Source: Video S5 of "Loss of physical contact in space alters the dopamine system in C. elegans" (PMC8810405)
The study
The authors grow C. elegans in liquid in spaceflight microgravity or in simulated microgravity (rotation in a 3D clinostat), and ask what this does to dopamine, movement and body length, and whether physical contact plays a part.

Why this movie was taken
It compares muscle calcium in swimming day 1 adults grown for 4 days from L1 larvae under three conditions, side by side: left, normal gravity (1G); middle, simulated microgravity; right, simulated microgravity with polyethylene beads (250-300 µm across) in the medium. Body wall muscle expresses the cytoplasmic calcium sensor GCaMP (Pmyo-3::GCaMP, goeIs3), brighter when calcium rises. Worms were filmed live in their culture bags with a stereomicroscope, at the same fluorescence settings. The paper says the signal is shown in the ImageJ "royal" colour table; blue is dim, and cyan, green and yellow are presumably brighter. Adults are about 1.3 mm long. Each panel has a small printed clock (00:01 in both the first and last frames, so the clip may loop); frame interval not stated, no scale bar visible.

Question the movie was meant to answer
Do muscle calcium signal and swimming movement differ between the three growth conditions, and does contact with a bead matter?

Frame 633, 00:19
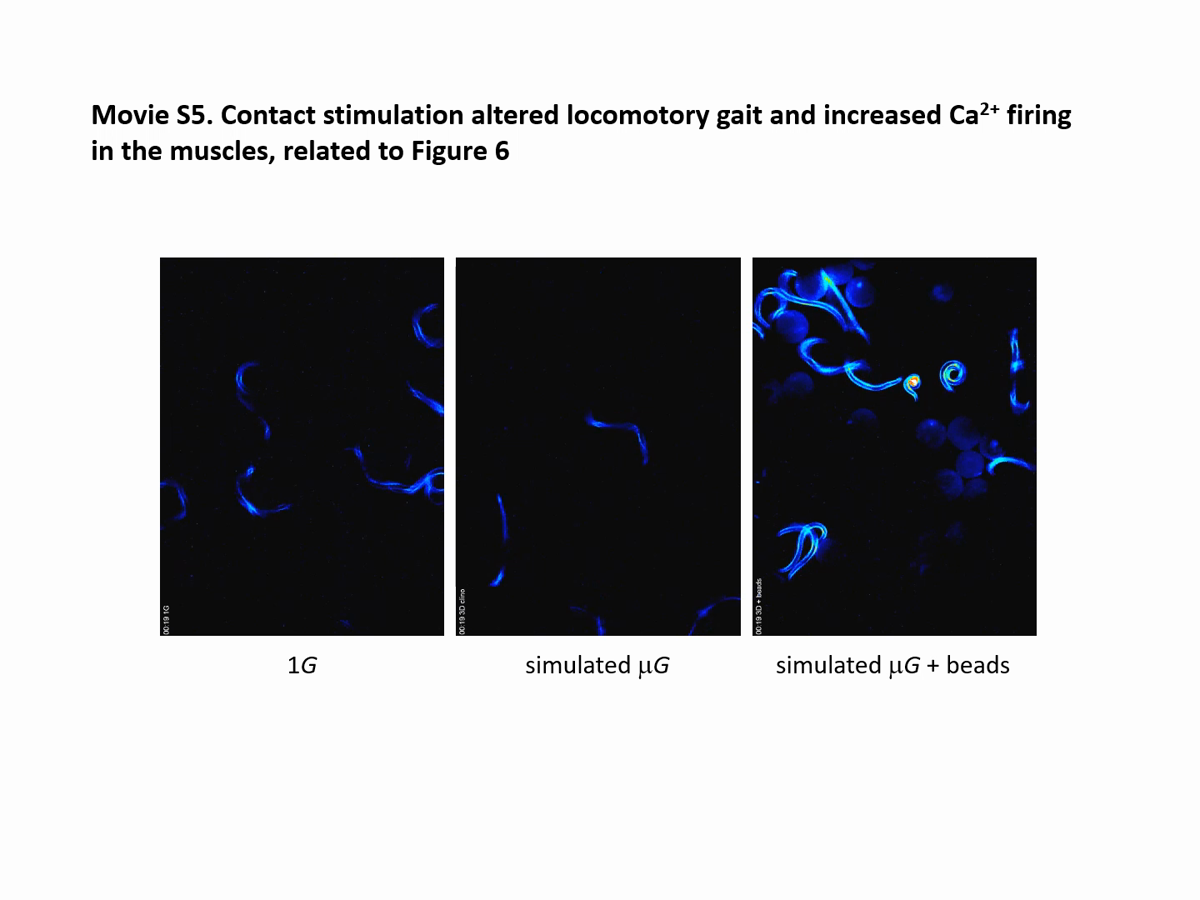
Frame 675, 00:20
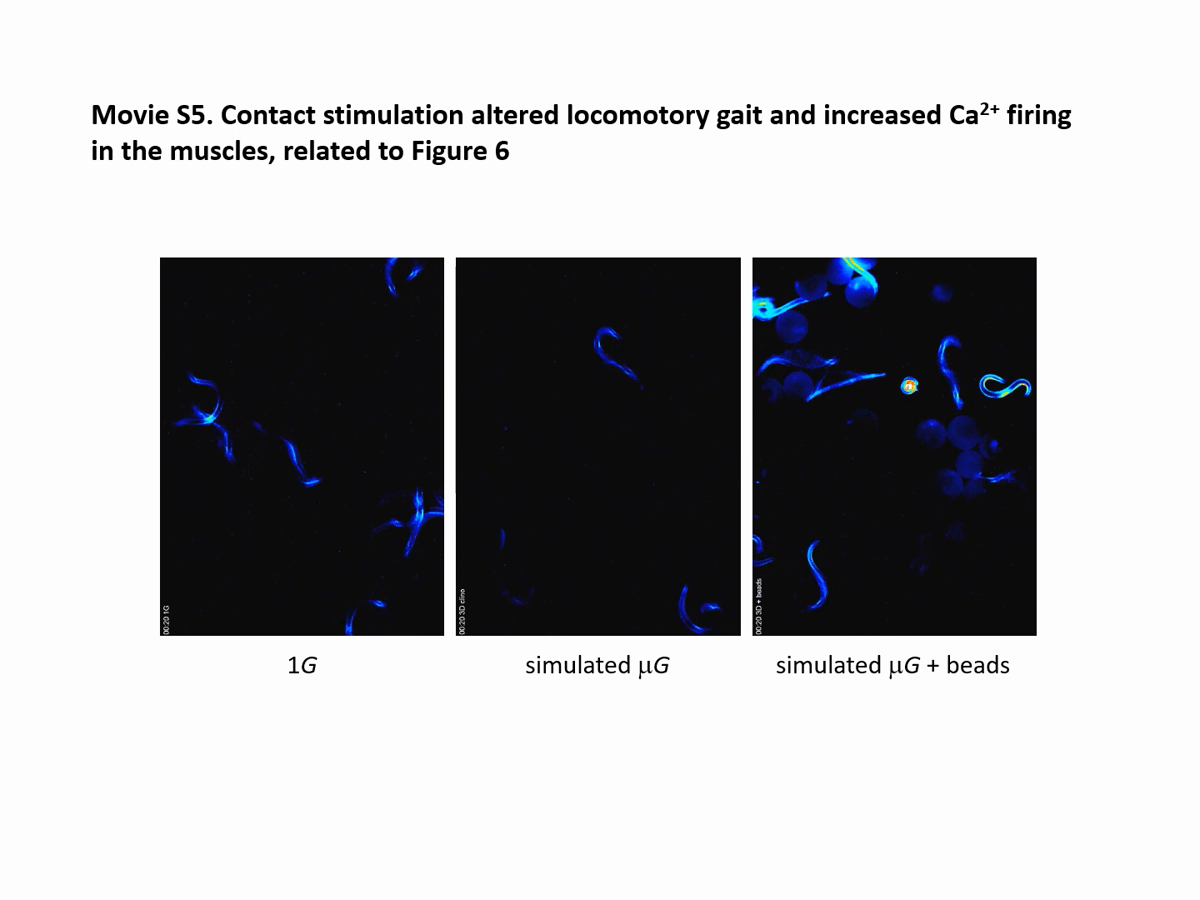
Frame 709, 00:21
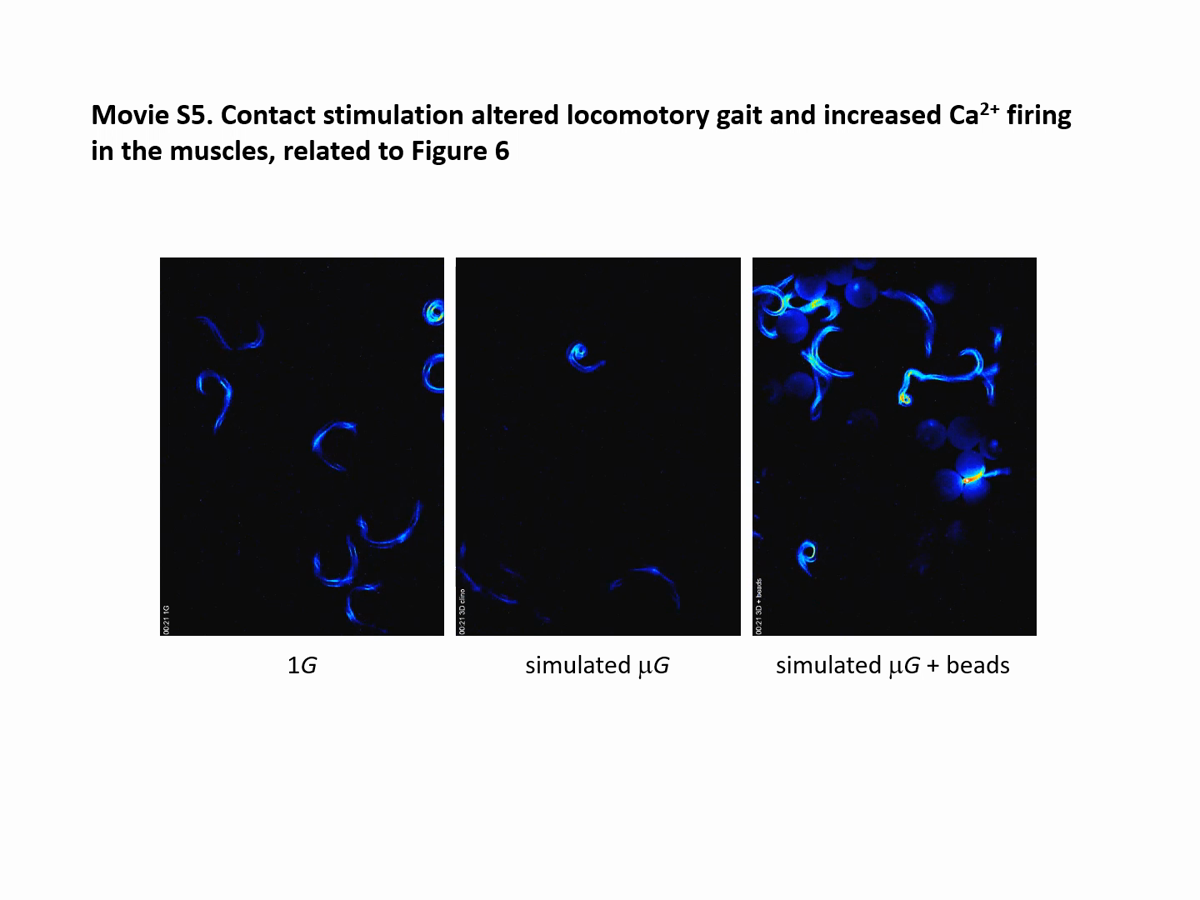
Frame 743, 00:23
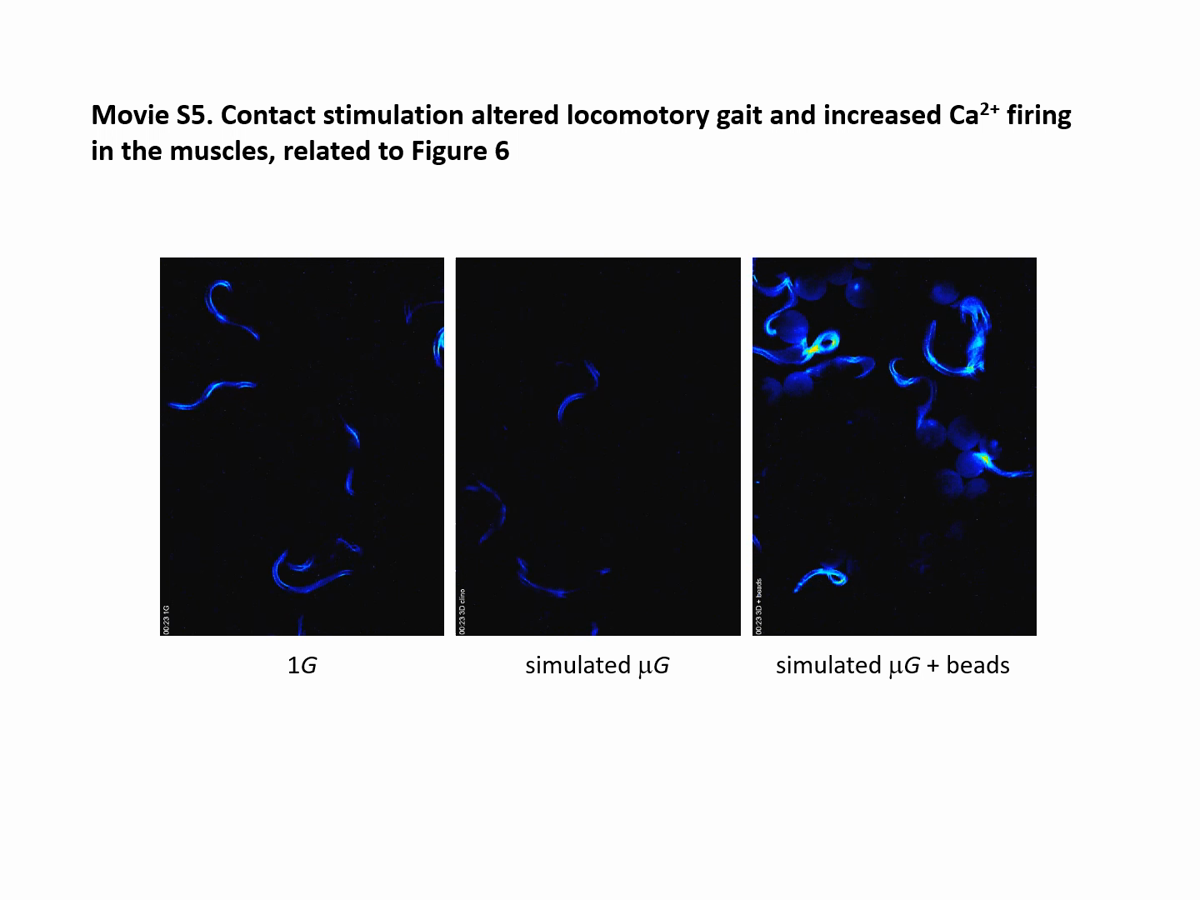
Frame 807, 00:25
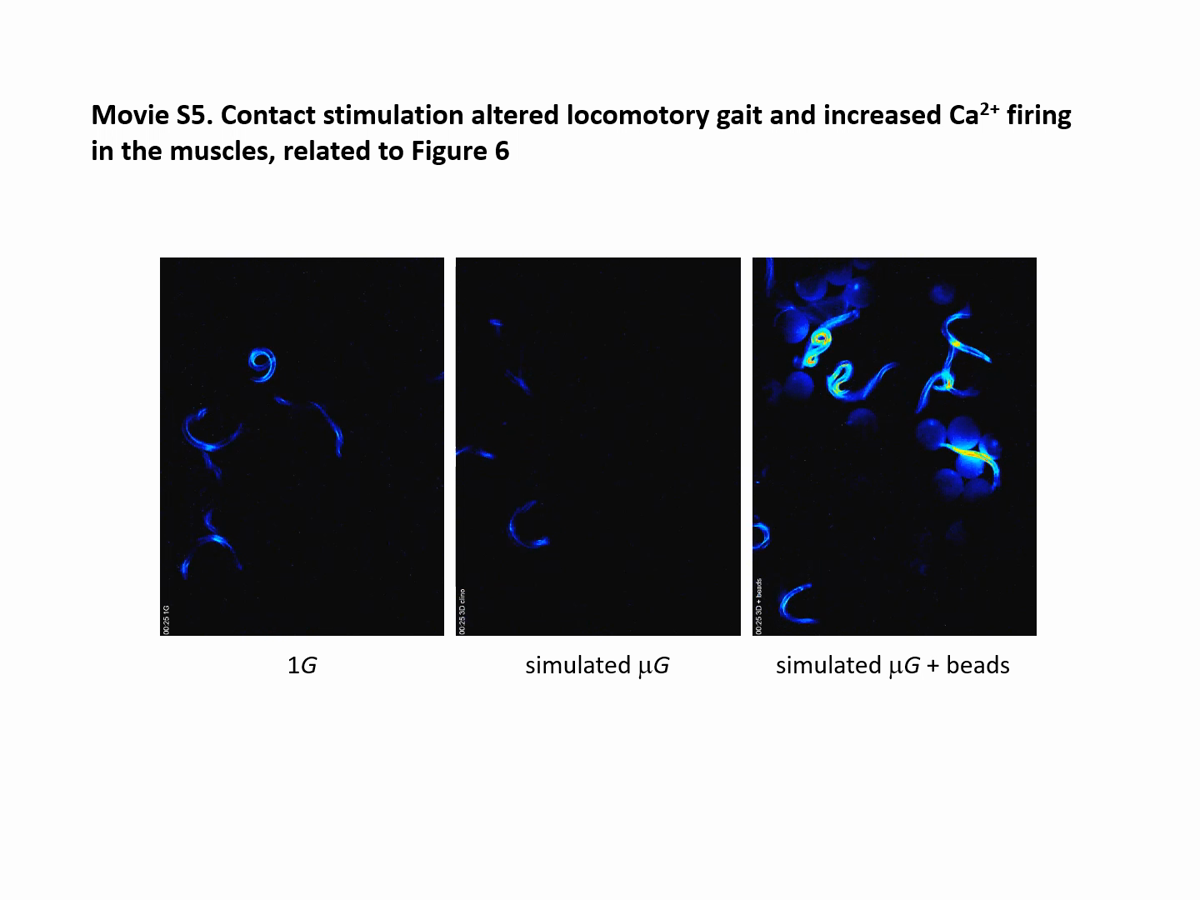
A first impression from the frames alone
A formerly knotted worm stays bright as an open body clear of beads, then dims. Frames: the knot unwinds, one curled end remains hot, then the worm is an extended, non-crossing body that is bright along much of its length for roughly half a second before dimming in a shallow S. No bead visibly touches it, so neither stacking nor bead light readily explains this phase. Inference: it is among the cleanest evidence here for genuinely high muscle calcium during the knot, with the lingering signal set by slow sensor release. A shift in depth could also contribute.

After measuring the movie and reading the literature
Uncoiling worm stays bright; its knot looks stacked
One tightly coiled worm uncurls into an open, moderately bright worm, but its estimated total light is about the same before, during and just after the coil, so its knot's extra brightness can be explained by the body lying over itself and is not good evidence for a surge of muscle calcium.

A worm between the two bead clusters coils into a tight knot, stays coiled for about three seconds, and opens again. The first reader argued that the open worm, bright with no bead touching it, shows that muscle calcium was truly high in the knot, with slow sensor release carrying the signal over. The decisive tests, raw images with a reference channel and worms with plain GFP in muscle, are not available. What follows rests on one worm and on brightness rebuilt from display colours.

The sequence is real. Images refresh about every 0.14 s. The knot loosens at 701-709; at 717-735 the worm lies open and clear of beads and neighbours, then loops at 739 and starts thrashing. Median brightness is 61-70 while open and 45-51 afterwards. Open worms in this panel have a median of 50 and a 90th percentile of 68, so it is bright but not exceptional.

Total light is similar before coiling (31.7k), in the knot (29.7-32.4k) and once open (31.5-33.4k), while its area halves and returns. A body lying over itself would do this. The worm was also already bright before coiling, so its open brightness afterwards need not come from the knot.

Several measurements limit this. A colour scale that stretches hot values gives the knot a 15% excess, and 28% at 701. A few knot pixels are near white, so some light may be hidden. At 701, without near-white pixels, the total is about 7% above the open worm. Of three coils examined, two kept their total across release, but only this one kept it throughout. The second bead coil ranged from 16k before to 30-35k coiled and 24k later; a 1G coil went 21.6k, 27.2k, 16.4k. Real calcium change, or depth, may matter in those. The stacking claim is therefore kept to this worm, at about 60%.

The afterglow reading has its own problem. Published vulval-muscle GCaMP3 decay (PMC4277086) predicts about 24% loss over 713-739; the measured change is about 1%. Dimming comes abruptly when thrashing starts, in a smeared image. Median falls 24-32%, total 13-17%, and one measure recovers to within 6-10% by 761. Blur, roll or depth probably explain most of it, though edge sharpness did not clearly worsen. A small real fall remains possible.

The source paper measures the strongest signal at a bend and does not discuss coils or overlap in the passages read. Whether looped worms entered its plot is unknown. The result is a caution about peak brightness in overlapping bodies, not new biology.

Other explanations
1. Real calcium rise in the knot plus slow sensor afterglow: about 15%. FOR: open body at about the panel's 90th percentile; scale D and 701 leave a 7-28% excess; 2 of 3 coils had higher totals coiled than at another time. AGAINST: for vulval muscle GCaMP3 the published fit 0.45+0.55exp(-t/1.57 s) (PMC4277086) predicts about 24% loss over 713-739 if calcium fell at release; measured about 1% (33.1k to 32.7k). This fit is for a different muscle.
2. Calcium steadily raised before, in and after the knot, falling only when thrashing starts: about 20%. FOR: total flat to 739, then 13-17% lower at 747-753. AGAINST: 761 is within about 6-10% of 735-739.
3. Neighbour or bead light during 717-739: under 5%; outlines are clear. It does affect 705-709.

FINAL DIMMING, a separate question: mostly blur, roll or defocus, about 65%. FOR: median falls 24-32% but total 13-17%; 743 smeared. AGAINST: edge sharpness was not clearly worse after (0.50, 0.60 against 0.58-0.62).

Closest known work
Nearest: PMC4277086 (opened). Same: Pmyo-3::GCaMP3 in body wall muscle of moving worms, slow decay (1.57 s vulval muscle, 0.88 s body wall). Different: tagRFP-T ratio, GFP control, 26 Hz; no coil release in the passages read. Left here: one uncorrected coil release, mainly a caution about overlap; no new biology.
PMC13270498 (opened): same goeIs3 reporter and royal colours; reports calcium transients after worm-to-worm contact on plates; no coil test in passages read.
PMC8810405 (source, opened): peak signal only.
PMC6062986 (opened): RME neuron calcium falls in omega turns; a neuron, not muscle.
PMC5030097 (abstract only): posture of self-occluding coils, no calcium.

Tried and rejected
Exponential afterglow as main account: open phase flat. Body shortening as separate evidence of contraction: 77-86 px (717-735) against 79-89 px (747-761), no useful difference. Early box sums suggesting no dimming included neighbours; replaced by hand outlines. Automated coil tracking gave no usable 3D case. A third bead-panel coil (157-247) had level totals but met neighbours on release (251-285), so it was not counted. Group comparison, muscle-GFP control and a decay fit in raw images could not be run.

